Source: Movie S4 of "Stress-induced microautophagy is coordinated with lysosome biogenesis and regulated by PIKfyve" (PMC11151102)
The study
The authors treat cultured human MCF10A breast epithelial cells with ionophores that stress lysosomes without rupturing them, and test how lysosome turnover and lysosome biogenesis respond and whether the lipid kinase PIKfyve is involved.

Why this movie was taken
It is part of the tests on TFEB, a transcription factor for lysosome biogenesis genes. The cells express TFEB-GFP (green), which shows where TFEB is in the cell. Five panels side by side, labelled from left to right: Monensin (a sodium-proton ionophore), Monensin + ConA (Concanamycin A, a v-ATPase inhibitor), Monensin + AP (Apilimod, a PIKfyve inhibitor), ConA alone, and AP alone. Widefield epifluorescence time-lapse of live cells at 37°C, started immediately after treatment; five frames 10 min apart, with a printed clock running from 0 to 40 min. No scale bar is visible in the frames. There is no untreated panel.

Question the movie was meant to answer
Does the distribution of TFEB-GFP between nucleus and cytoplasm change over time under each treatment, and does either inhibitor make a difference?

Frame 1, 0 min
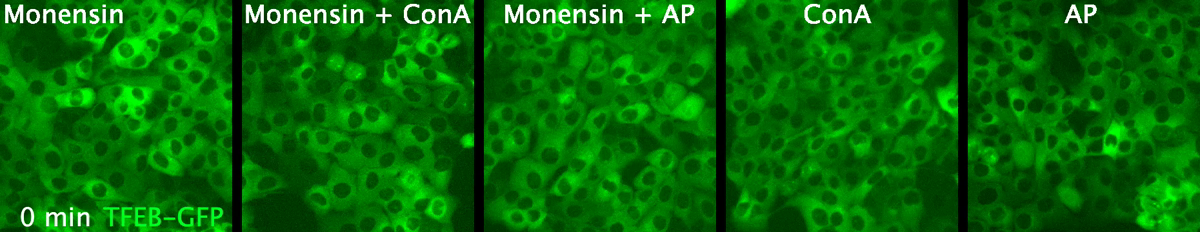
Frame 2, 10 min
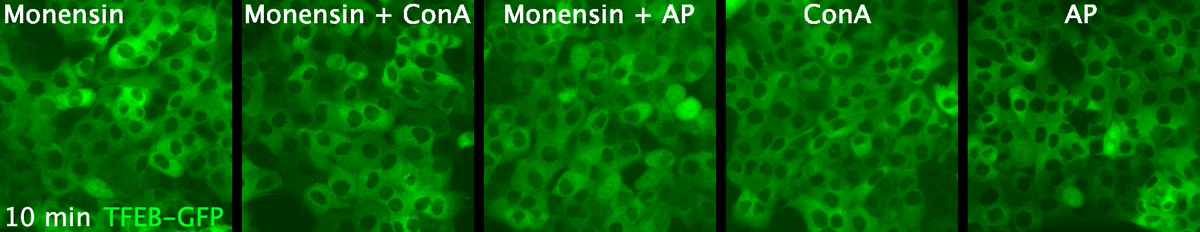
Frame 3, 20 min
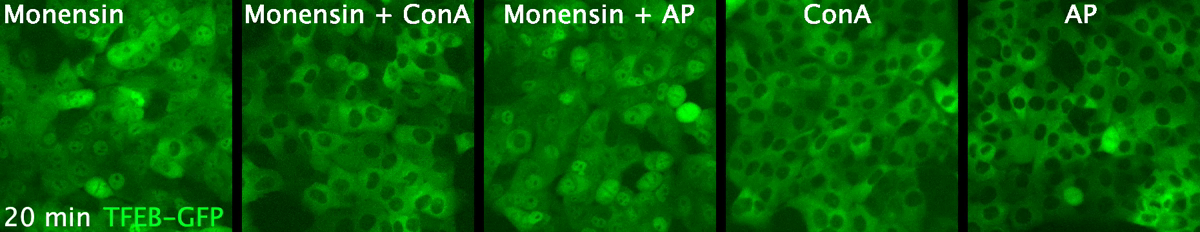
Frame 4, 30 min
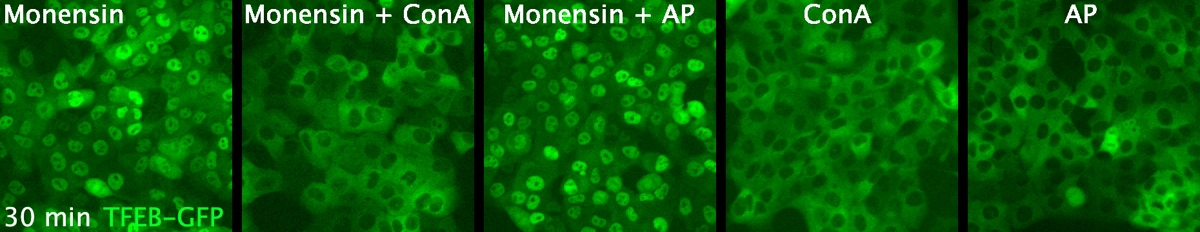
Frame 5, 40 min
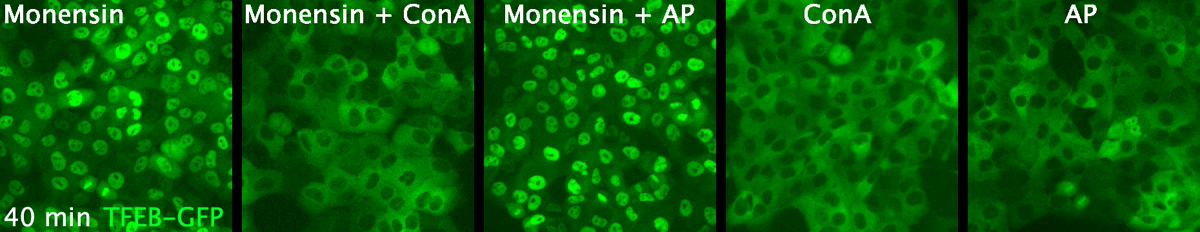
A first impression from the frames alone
Dividing cells move TFEB from the whole cell into compact nuclei within one 10 min interval, faster than interphase neighbours. Seen: at 20 min the bright neighbours are rounded with a dark band across the middle. At 30 min they are separating and TFEB-GFP still fills them. At 40 min four small, bar-like or angular nuclei are among the brightest in the field, and the cytoplasm around them is largely depleted. Interphase neighbours took about 20 min to go from dark to bright nuclei. Inference: TFEB in the mitotic cells may already be in its import-competent, 14-3-3-free state, so re-formation of the envelope is the only remaining step. That would place the interphase delay upstream of nuclear import. The compact nuclei show no dark nucleoli, so binding to condensed chromatin is an alternative to import.

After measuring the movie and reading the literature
TFEB jumps into newborn nuclei as division ends
In 5 of 6 clearly followed divisions in monensin-treated cells, the lysosome-gene regulator TFEB went from the whole cell into small new nuclei within 10 minutes; it was not shown to enter faster than in non-dividing neighbours, and whether monensin is needed is unsettled, since 1 of 3 divisions without it showed a weaker version.

Tests that this claim needs and that cannot be run come first: there is no vehicle panel, no chromatin, envelope or NLS marker, no phosphorylation readout, and only one frame every 10 min.

What is seen. In 5 of 6 clearly followed divisions under monensin with or without AP, TFEB-GFP is spread through the cell at 30 min and sits in compact nuclei at 40 min, including both named cells and the monensin-alone cell. Nucleus/ring ratios in the four divisions measured in Movie S4 reach 2.06-3.36. The sixth, in Movie S3, splits by 20 min and never forms compact bodies. GFP-Gal3 shows no bars in 2 of 2 control divisions.

Condensed chromosomes are dark before this, as plates at 20 min in Movie S4 and as separated plates at 30 min in Movie S3. That argues against binding to condensed chromosomes and favours entry when envelopes are expected to reform, perhaps with binding to decondensing chromatin. The envelope step is inferred.

The claim of speed did not hold. Daughters rise high in ratio, about 1.1-2.4 in 10 min if they start near 1, against a median 0.99 and 95th percentile 1.60 in the best interval of 69 interphase nuclei. But daughter nuclei are smaller (32-94 px against 124), and the nuclear excess gained, about 4,060-8,150 units, overlaps interphase (median 5,031, 95th percentile 9,834). By then interphase neighbours are past their lag, so the reader compared signalling delay plus import with import alone. An upstream delay is plausible but untested.

Is monensin needed? Unsettled. One of 2 AP-alone divisions shows parallel bright bars in its daughters (ratios 1.66 and 1.94) among dark interphase nuclei. The other is in anaphase at 30 min yet diffuse at 40, and one ConA-alone split shows nothing: 1 of 3. Even the positive case is weak, with peak 166 before and 187 after and contrast close to controls. A rounded Monensin + ConA pair loses central signal over 40 min, consistent with entry then export, but its division was not seen.

The nearest paper opened, PMC7138195, reports TFEB hyperphosphorylated in mitosis even with Torin1. That conflicts with the reader's dephosphorylated, 14-3-3-free mitotic pool unless dephosphorylation occurs at exit. It does not describe entry into daughter nuclei; its primary article was unavailable. The source paper's Figure 4 and supplement text do not report dividing cells.

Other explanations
1. Reader's model, mitotic TFEB already dephosphorylated and 14-3-3-free: about 0.15. For: quick entry after mixing. Against: reported CDK1-dependent hyperphosphorylation in mitosis on repressive sites, even with mTOR inhibitors. Dephosphorylation at exit would look the same. Phosphorylation not measured here.
2. Binding to telophase chromatin, with or without import: about 0.25 as contributor. For: bar shapes. Against: plates are dark until then, so binding to condensed chromatin before telophase is not seen. Cannot be separated without markers.
3. Truly faster import than interphase: about 0.1. For: ratio rises high. Against: signal gained overlaps interphase, which itself makes about half of its 40 min rise in one interval (0.50 and 0.48).
4. Entry by default at every division, without stress: about 0.2 as a general rule. For: 1 AP-alone division, and a rounded Monensin + ConA pair whose central signal falls from 171 to 92 and from 174 to 119. Against: 2 of 3 monensin-free divisions negative at 40 min; the pair's division was not seen.
5. Thickness, focus, saturation or splicing: below 0.05 for the monensin cells; up to 0.3 for the weak AP-alone bars, whose contrast is close to controls.
6. Cell death: below 0.05; plates and symmetrical daughters show mitosis.

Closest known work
Nearest: PMC7138195 (opened), commentary on Odle et al. 2020. Same: TFEB in dividing cells; hyperphosphorylated in mitosis even with Torin1, and exported just before envelope breakdown. Differs: does not describe entry into daughter nuclei. What is left as new: TFEB-GFP entering telophase nuclei under monensin within one 10 min interval (5 of 6). The primary article PMC6964153 is not in the open collection and may show it.
PMC6098152 (passages opened): TFEB shuttles in fed cells, export limiting. Differs: no mitosis in passages read.
PMC5156526 (passages opened): many factors and an NLS tag are enriched on mitotic chromosomes live. Differs: TFEB is excluded here until telophase.
PMC5023730 (passages opened): review of nuclear reset at mitotic exit; TFEB not in passages read.
PMC12697359 (not opened; abstract): cAMP-driven TFEB-GFP import, no division in abstract.

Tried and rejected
My own first reading, that the AP-alone cell shows monensin is not needed, was narrowed: 1 of 3, weak. Within-cell contrast test: not decisive, because it collapses onto the nucleus in some plainly positive monensin cells (MA2a 1.44, MAtop 1.55 and 1.50), and rises in the Monensin + ConA pair as the nucleus darkens. Radial profiles: GFP-Gal3 daughters are flat (0.87-0.97 of centre at 4 px or so) while AP-alone daughters fall to 0.66-0.69 at 4 px, near the monensin cells (0.47-0.75) but the diffuse AP-alone pair is also at 0.71 and 0.83, so profiles do not settle it either. GFP-Gal3 has a different scale. Faster import by amount: not supported. Saturation and bleaching: clipping small, monensin panel means fall about 12-13%. Torin1: a metaphase cell keeps a dark plate at 40 min; one edge cell appears to lose nuclear TFEB from 30 to 40 min, single cases. No usable division noticed in sgATG5 + monensin. Tests that could not be run: vehicle control, minute sampling, histone, envelope or NLS marker, import-dead TFEB, phospho-TFEB.

